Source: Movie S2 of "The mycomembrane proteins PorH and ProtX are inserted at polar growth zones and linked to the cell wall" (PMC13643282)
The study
The authors ask how proteins are assembled into the mycomembrane, the outer membrane of this rod-shaped bacterium, using the proteins PorH and ProtX as models. They put a small ALFA tag on the protein and detect it in living cells with a fluorescent anti-ALFA nanobody, which is expected to reach only tags exposed at the cell surface.

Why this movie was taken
It is the ProtX counterpart of a similar PorH movie. Cells (strain DB42) carry ProtX-ALFA under an IPTG-inducible promoter and sit on a 2% agarose pad containing 500 µM IPTG (inducer) and 12.5 nM Atto488 nanobody, at 30 °C. Left panel: merge; middle: ProtX (green, nanobody bound to ProtX-ALFA); right: phase contrast (PC). Widefield imaging, one frame every 2.5 min for about 2 h. Three examples are shown; the number at top left (1 in the first frame, 3 in the last) appears to give the example, and they seem to play one after another, about 50 frames each, with the clock restarting. Scale bar 2 µm.

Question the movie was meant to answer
When and where on the cell does surface ProtX signal appear as cells grow and divide?

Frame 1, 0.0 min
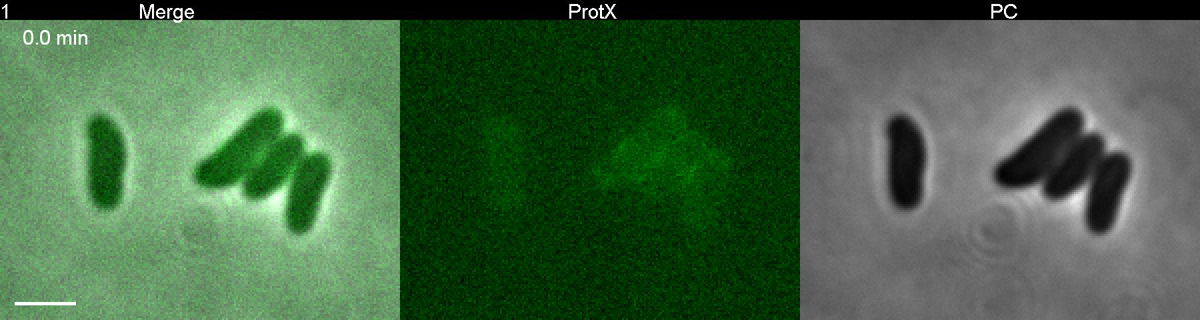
These *Corynebacterium glutamicum* rods have a layered envelope: plasma membrane, peptidoglycan, arabinogalactan, and an outer mycomembrane built on mycolic acids. Other work shows that corynebacteria elongate by inserting new wall at their poles, where DivIVA recruits the synthesis machinery. They also build a septum that becomes two new poles when the daughters snap apart. ProtX is a small mycomembrane protein, known to carry mycolic acid attached by the mycoloyltransferase MytC, so it must cross the plasma membrane and the wall before reaching the surface. Here IPTG drives ProtX-ALFA, and the nanobody should bind only tags exposed outside. Its signal therefore reports arrival at the surface rather than synthesis, and can show whether ProtX emerges at growing poles, septa or all around the cell.

At the start, one cell lies alone and three lie side by side, an arrangement that probably comes from earlier snapping divisions. All four are intact, phase-dark rods about 2.5–3.5 µm long, with no clear constriction. The ProtX channel shows only a weak haze over the cell bodies, with no bright outline, pole or septal band. Little ProtX-ALFA is therefore detectably exposed yet, as expected if induction is just beginning. The haze could be autofluorescence or a trace of leaky expression.

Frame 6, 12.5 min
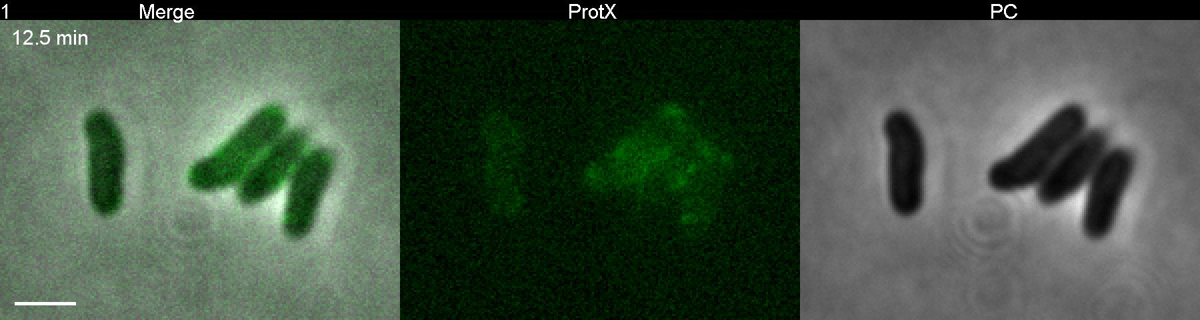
The first ProtX-ALFA is probably reaching the cell surface, and it arrives unevenly. The haze over the clustered cells gradually resolves from about 7.5 min into small patches. Some sit at or near poles, notably both ends of the longest rod and the lower end of the outermost one, while others lie along the flanks where neighbours touch. The lone cell stays much fainter, so exposure differs between cells, perhaps through differences in induction or export. Widefield light from adjacent cells also adds up in the cluster, and the surrounding background has dimmed, so some of the gain is contrast.

The rods are also elongating: the lone cell is roughly a tenth longer, with little change in width and no clear constriction. Polar patches would fit delivery where new envelope is built, but the lateral ones mean a strictly polar route is not established. Patches might also mark ProtX clustering in the mycomembrane after it arrives.

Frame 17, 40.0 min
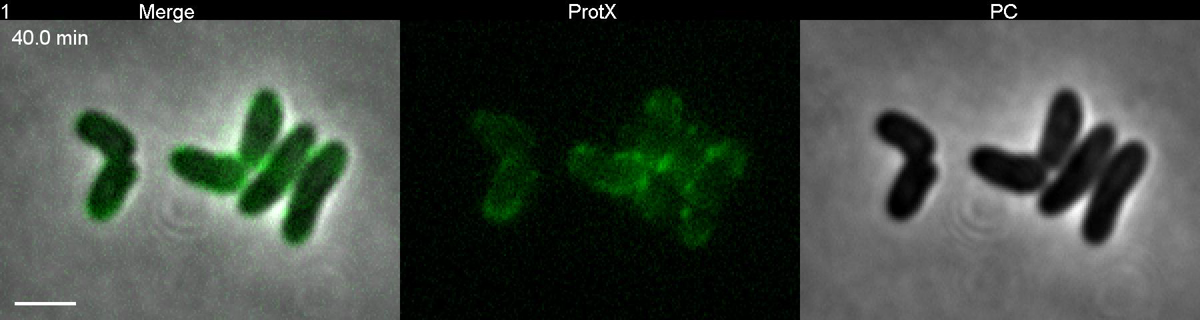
Two predivisional cells have now split by V-snapping. The longest clustered rod bends sharply into two daughters between 17.5 and 22.5 min, and the lone cell does so between 37.5 and 40 min. Both were nearly straight and showed little constriction beforehand, so their septa were probably already built. Other work shows that the septal envelope, including mycomembrane, assembles before the outer envelope joining the daughters breaks on one side, leaving a hinge; in this species the break itself takes about 10 ms [PMC4999543].

Meanwhile more ProtX-ALFA becomes exposed: the patches develop into partial outlines with foci, supporting a surface location. In the lone cell, unaffected by overlapping neighbours, an old pole brightens from about 30 min and stays brightest after the snap. Neither of its new poles is lit in this first frame after the snap, and no midcell band came before. ProtX may be scarce at the septum, or nanobody may need time to bind there. Foci near the clustered pair's junction could be new-pole signal, but touching neighbours make their origin unclear.

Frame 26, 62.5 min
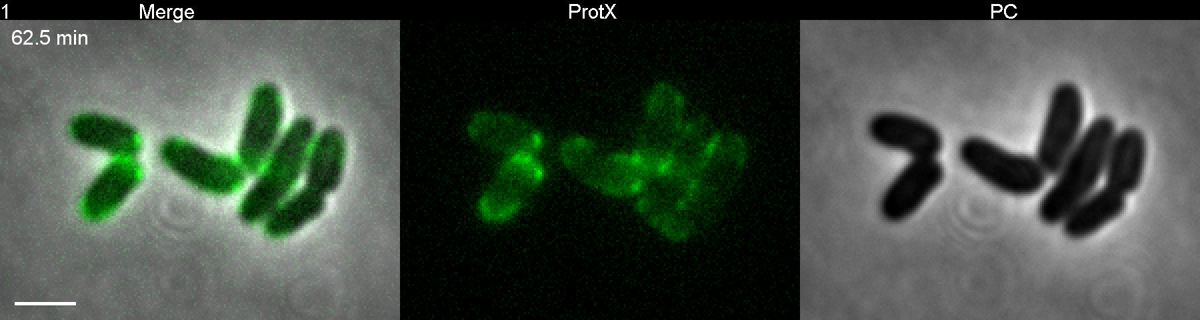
The separated daughters now expose ProtX-ALFA at their new poles. In the isolated pair, signal appears at the junction by about 45 min, 5–7.5 min after the snap, and strengthens into bright foci on both facing poles by 55–62.5 min. ProtX may already sit in septal mycomembrane that snapping uncovers, or it may be delivered there afterwards. The delay does not separate these, because nanobody binding at 12.5 nM probably takes minutes. The S-layer of this species behaves alike: new poles lack it during the V-snap and shortly after [PMC12337289].

The lower daughter brightens most, at its old pole, new pole and outline, while its sister stays dimmer, so sisters do not display ProtX equally. The inner end of the earlier clustered daughter also stays bright, consistent with new-pole signal, though neighbours still overlap it.

The outermost rod V-snaps between 60 and 62.5 min. Its junction shows no bright new-pole foci yet, which resembles the isolated pair just after its snap.

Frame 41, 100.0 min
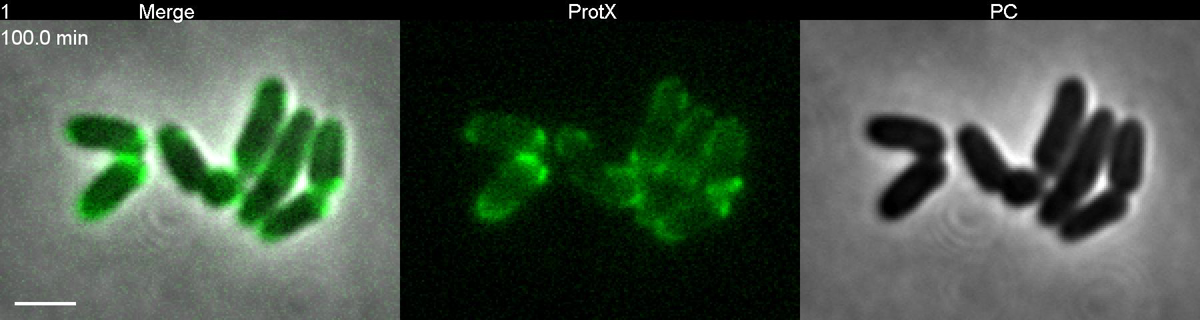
The outermost pair now repeats what the isolated pair showed: ProtX-ALFA becomes exposed at both new poles some minutes after the snap. Its junction, unlit at 62.5 min, begins to brighten by 67.5–70 min, carries distinct foci by about 75 min, and these become among the brightest signals in the group. This onset, again 5–10 min after the snap, strengthens the link between division and ProtX display. It still fits either new delivery or nanobody slowly reaching ProtX already in the septal mycomembrane.

The tilted clustered daughter V-snaps between 97.5 and 100 min, yielding a rod and a short, round-looking cell. *C. glutamicum* can divide asymmetrically, but the rounder daughter may instead be tipped partly end-on. No bright band marked the division site beforehand, and the new junction remains dim.

In the isolated pair, new-pole foci persist, especially in the lower daughter, while elongation is modest. ProtX probably spreads little from these poles, or its supply there continues.

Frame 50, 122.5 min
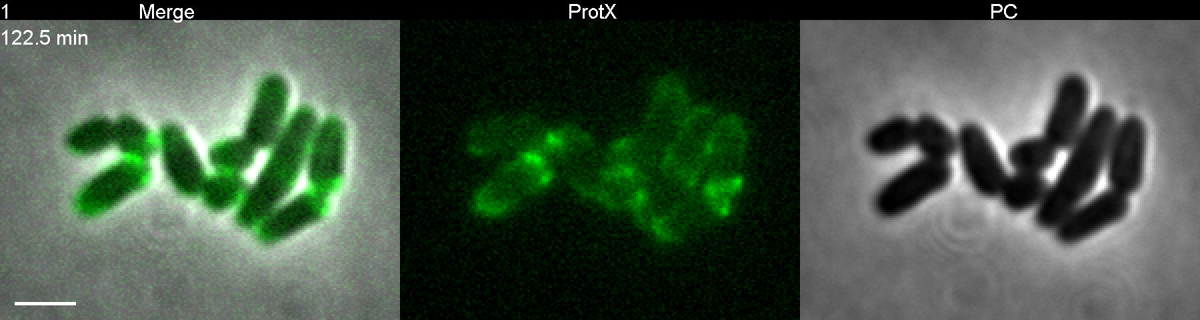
Two more cells divide, both without a bright ProtX-ALFA band at the division site beforehand. In the cluster, the uppermost rod shows a notch nearer its inner end at 105–107.5 min, then V-snaps by 110 min. Its short inner daughter swings away, still hinged to its sister, so here slight furrowing was visible before the outer envelope broke. The dimmer isolated sister V-snaps between 120 and 122.5 min, about 80–85 min after its own birth, while its brighter sister has not divided.

The newest junction is still dim, as expected from the earlier lag. Around the short clustered daughter and the tilted pair, foci become more distinct, but these cells touch, so I cannot assign them confidently to new poles. The lag is therefore clearest in the isolated and outermost pairs. Their new-pole signal persists while the flanks remain weaker, suggesting that exposed ProtX stays local or is continually replenished there.

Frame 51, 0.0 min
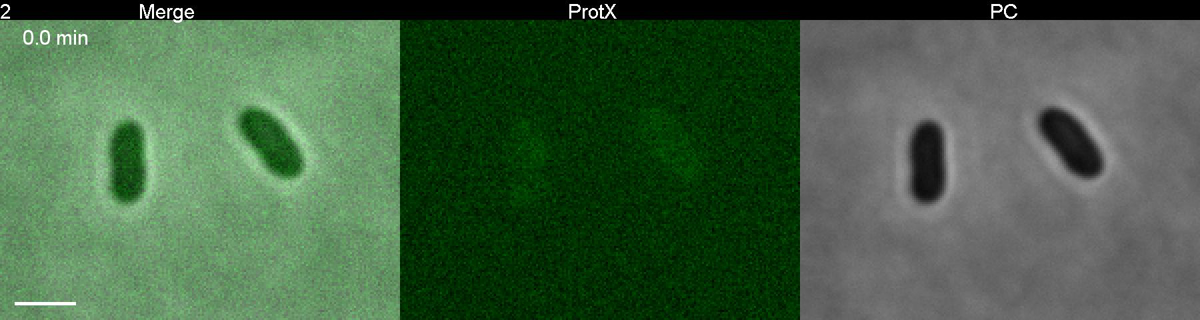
The movie restarts with a second example, so this is a new pair of cells back at the beginning of imaging, not a loss of ProtX from the earlier microcolony. Two separate *C. glutamicum* rods, each just under 3 µm long, are intact and phase-dark. One has perhaps a very slight waist at midcell, which might mean a septum is under way, but this is too subtle to call a division site.

Neither cell yet exposes detectable ProtX-ALFA as an outline, polar focus or midcell band. Both carry only a faint, grainy haze barely above background, as in the first example, which fits induction just beginning, with autofluorescence or slight leaky expression contributing.

Because these cells do not touch, old poles, flanks and new poles can be assigned without overlapping neighbours. They therefore offer a cleaner test of whether ProtX again appears at new poles about 10 min after V-snapping, and of where it first surfaces before any division.

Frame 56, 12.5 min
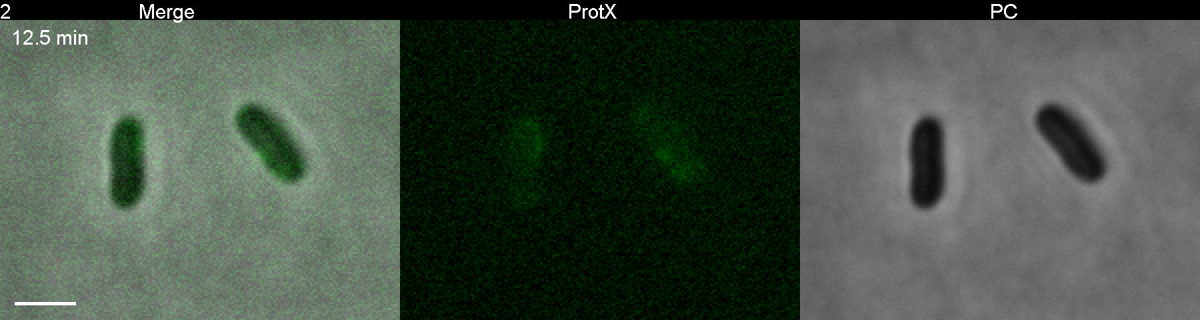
Both isolated cells are probably beginning to expose ProtX-ALFA, and each does so unevenly along its length. In the upright rod, weak signal gathers from about 5 min in the upper half, mainly along one flank. In the slanted rod, the lower half brightens into grainy patches near that pole, clearest at 12.5 min. Neither cell shows a sharp polar cap or midcell band, and the signal remains close to noise as the background dims.

With no touching neighbours, the flank signal cannot be overlapping light from another cell, so early display is probably not confined to the pole tips. The bias toward one half could reflect faster envelope growth at the older pole, known in this species, but pole ages are unknown here, and slight tilt or focus change could contribute.

Both rods have lengthened by roughly a tenth at nearly constant width. The upright cell's slight waist persists without deepening, and neither has snapped.

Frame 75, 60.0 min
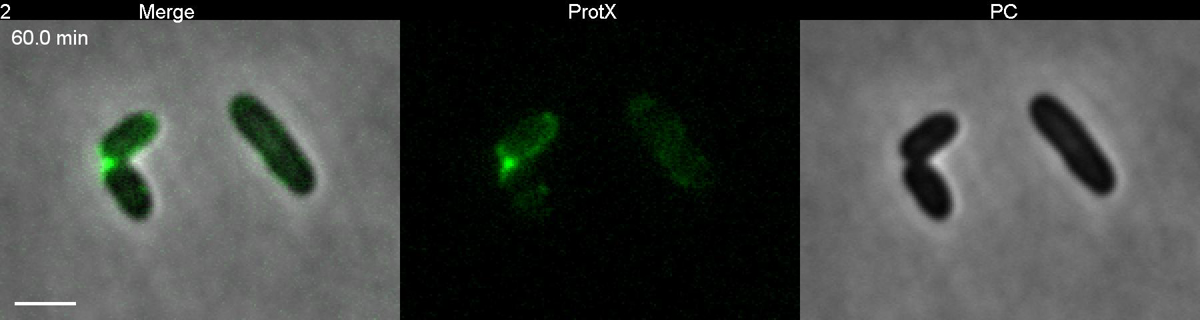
Surface ProtX again concentrates at a division site only after the daughters separate. The upright rod, straight and barely waisted at 40 min with no midcell ProtX band, has V-snapped by 42.5 min. Modest signal at the junction by 47.5 min, 5–7.5 min after the snap, becomes a bright focus by 52.5 min and intensifies to 60 min. It sits in the cleft on the outer side of the V, where the envelope has torn, and reaches along both new poles. Exposure of septal ProtX and fresh delivery both remain possible.

The daughters inherit the earlier bias: the upper half was already brighter before the snap, and its daughter now also shows a bright outline and old pole, while its sister stays dim. A completed septum may already have separated two unequal compartments, making tilt a less likely explanation.

The slanted rod, undivided but about a third longer than at 12.5 min, shows only faint, patchy ProtX. Equal time with inducer and nanobody, and elongation itself, are therefore not enough to produce such a focus here.

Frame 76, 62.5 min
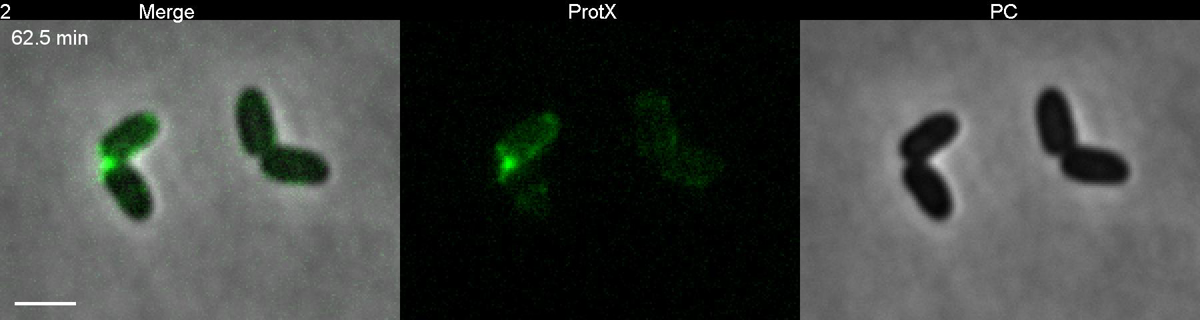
The slanted rod has now V-snapped, within one 2.5-min interval. Nearly straight at 60 min, it has become two daughters of about equal length bent some 70° from a line. The abrupt break fits turgor pushing apart two poles already built at the septum once the outer envelope fails on one side. The daughters touch on the inner side of the bend, so the hinge is probably there and the envelope probably tore on the outer side.

ProtX-ALFA remains faint and patchy on both daughters, with no focus at the junction. As in earlier divisions, snapping does not at once reveal a bright new pole. If division triggers display, signal should appear here over roughly the next 10 min, though this dim cell may expose less ProtX.

The first pair's focus persists on the outer, torn side of its V, where newly uncovered pole surface is probably most accessible to nanobody.

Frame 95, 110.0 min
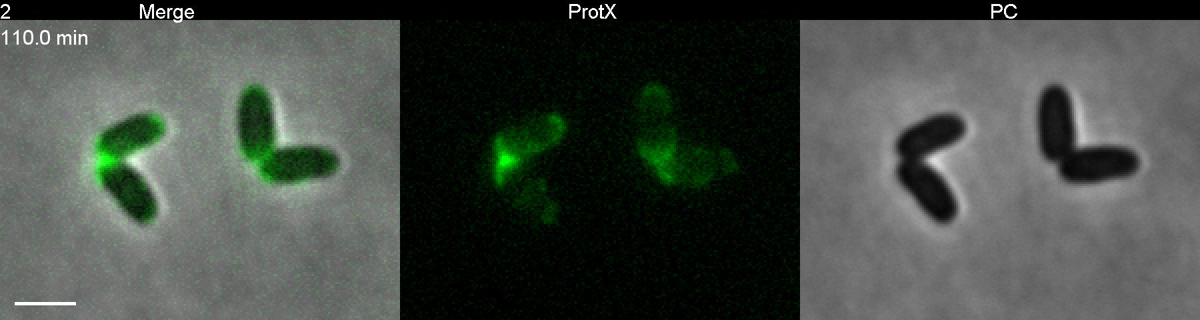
The slanted pair now displays ProtX-ALFA at its division site, as predicted. Signal first gathers at the junction by about 70 min (7.5–10 min after the snap), is clear by 77.5 min, and goes on rising slowly, by about a third more, until roughly 100 min. It covers the open, outer side of the bend and probably both new poles, but it is broader and dimmer than the first pair's focus. Division therefore seems to set where ProtX appears, while each cell's supply probably sets how much. The lag still fits either fresh delivery or slow nanobody binding to septal ProtX, though a rise lasting half an hour suggests that delivery continues.

Old poles also expose some ProtX: the upper daughter in each pair carries a cap there, leaving midcell flanks weaker, and the first pair's dim daughter gains a faint spot near its old pole. The second pair's daughters lengthen by perhaps 10–15%, and none of the four cells snaps. Polar ProtX fits insertion at growing poles, but the junction's persistent dominance suggests that division contributes more, or that ProtX spreads slowly from there.

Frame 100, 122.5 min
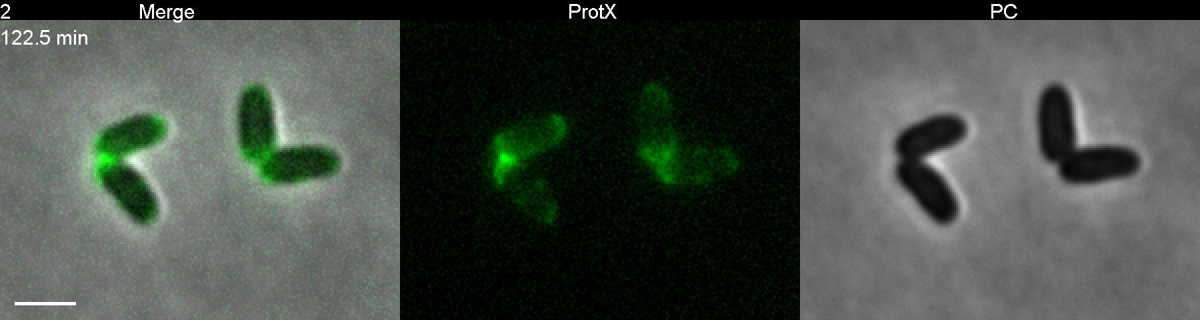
Surface ProtX holds its pattern over these 12.5 min, with no new division and little or no measurable elongation. In the first pair the junction focus has now lasted about 70 min, and signal still runs along the outer side of both new poles, including the otherwise dim daughter's. The second pair's broader junction signal and the weak old-pole caps also persist, with brightness changes no larger than frame-to-frame flicker; the first pair's focus reaches the top of the display range, so a further change at its centre could be hidden.

Because the ALFA nanobody binds with low picomolar affinity [PMC6764986], old signal can remain where ProtX first became exposed. A stable focus therefore need not mean continuing delivery, but it does suggest that ProtX spreads slowly in the mycomembrane, unless fresh supply balances spreading and bleaching. The first pair is at least 80 min past its snap without dividing again, so these cells are probably growing slowly, which would also limit new polar display.

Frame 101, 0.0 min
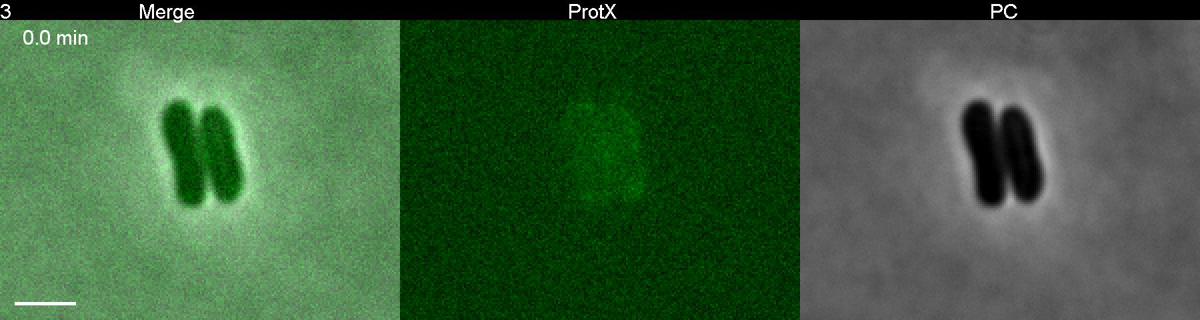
The movie restarts with a third example, so the bright junctions have not lost their ProtX; these are different cells at the beginning of imaging. Two intact *C. glutamicum* rods lie side by side, touching along part of their flanks, and are probably sisters that folded together after an earlier V-snap. Each is about 3.2–3.5 µm long, somewhat longer than the second example's cells at the start, so they may be nearer division. The outer contours bend slightly near midcell, but neither rod has a clear constriction, and phase contrast cannot show whether a septum is present.

Neither cell exposes ProtX-ALFA as a distinct cap, outline or midcell band. A faint haze lies over both, again consistent with early induction plus autofluorescence or leaky expression. It looks slightly stronger over one rod, but this is close to noise. If these are sisters, the poles made by their last division carry no bright ProtX, so pole identity alone does not produce signal without enough tagged protein.

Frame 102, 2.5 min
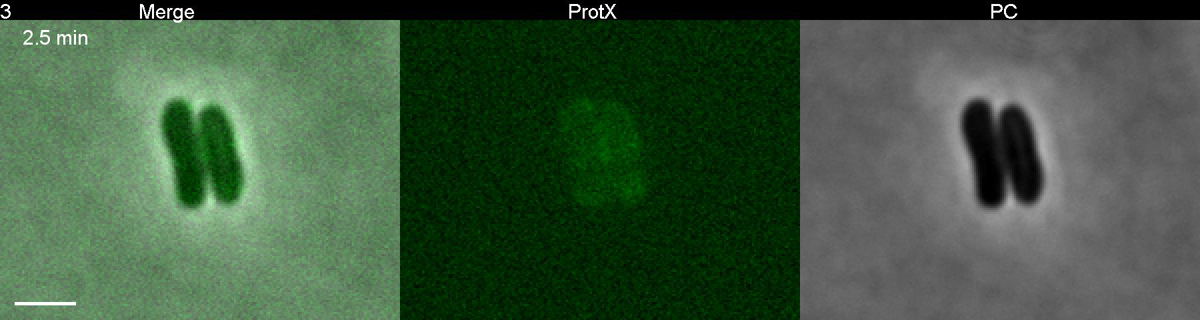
The two rods have not visibly grown, constricted or snapped in this single 2.5-min interval, which is expected when elongation in the earlier examples was only about a tenth over 12.5 min. Any septum being built inside them remains invisible in phase contrast.

ProtX-ALFA is still at the threshold of detection. The haze looks slightly grainier, with faint patches near the lower pole of one rod and along the flanks where the two cells meet, but part of this is contrast from the dimmer background, and light from the touching cells adds up between them. One frame cannot distinguish these patches from noise. If they mark the first tagged protein reaching the surface, they should persist and strengthen over the next few frames, as the early patches did in the first example. Neither rod shows a midcell band, so there is still no sign of ProtX exposed at a future division site.

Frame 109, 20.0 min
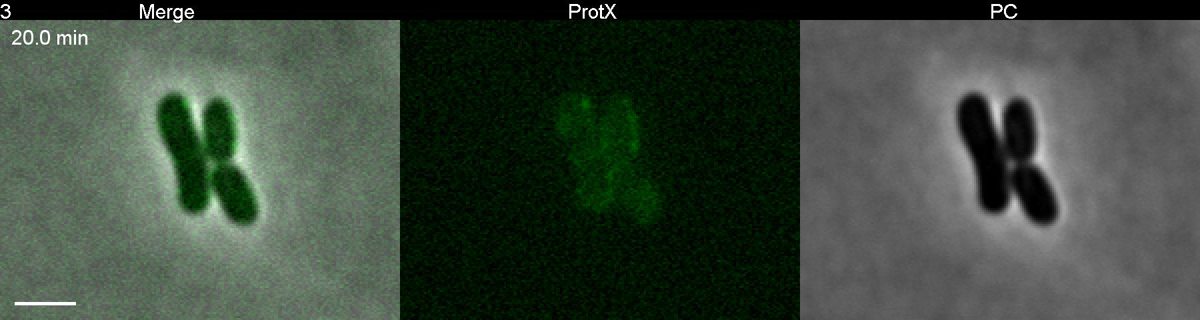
The right-hand rod completes division early, V-snapping near midcell between 2.5 and 5 min, so its septum was probably built before much tagged ProtX was available. Its daughters swing into a bend with the tips of the V toward the open side. The hinge is therefore probably on that side, and the tear faces the neighbouring rod. The upper daughter then gradually straightens, partly closing the angle, perhaps as growth and contact push on the hinged pair. The undivided neighbour lengthens by roughly a tenth.

ProtX-ALFA resolves from haze into faint partial outlines, with a small focus near the undivided rod's upper pole and weak signal along the upper daughter's outer flank. From about 17.5–20 min a thin line of signal also gathers on the torn side of the new junction, 12.5–17.5 min after the snap and later than in most earlier pairs. The lower daughter's new pole faces the neighbour's flank there, so the owner is uncertain. A slow, weak start fits a division completed while exposed ProtX is still scarce. If this signal does belong to the new pole, delivery after separation becomes more likely than uncovering of ProtX already in the septum.

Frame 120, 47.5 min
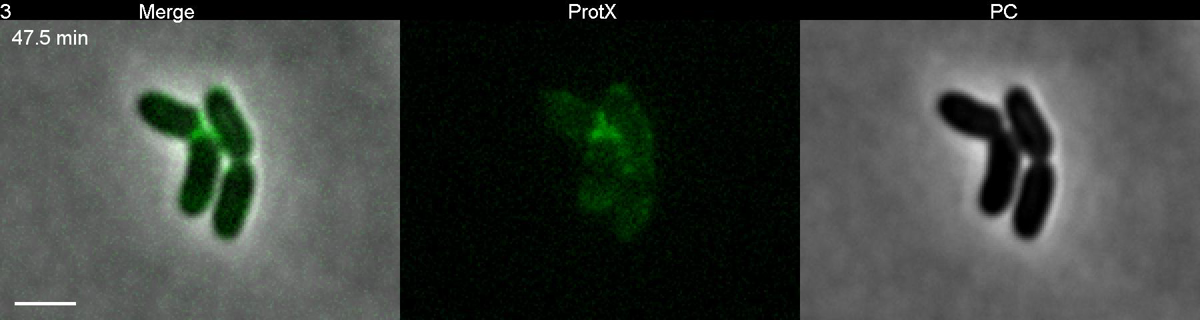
The second rod now divides and soon exposes ProtX-ALFA at its new poles. It V-snaps between 25 and 27.5 min with no midcell band beforehand. Its upper daughter swings away from the neighbouring pair, so the tear probably faces that pair and the hinge lies inside the bend. Signal gathers at the torn side by 32.5–37.5 min and becomes the group's brightest by 47.5 min, apparently spanning both new poles.

The earlier pair has meanwhile gained a small focus on the torn side of its own junction. It is distinct by about 22.5–25 min, some 20 min after that snap, and stays with the lower daughter's new pole when the neighbour swings away, so it probably belongs there rather than to the neighbour's flank. It gains little afterwards and is only about half as bright as the later pair's. New poles can thus display ProtX well after separation, which favours delivery after the snap over uncovering alone. The later division shows more, and sooner, probably because more tagged protein was available by then, though expression may also differ between cells.

The earlier pair's bend reverses as its neighbour snaps, probably because it is pushed, so its angle is a poor guide to the original hinge side.

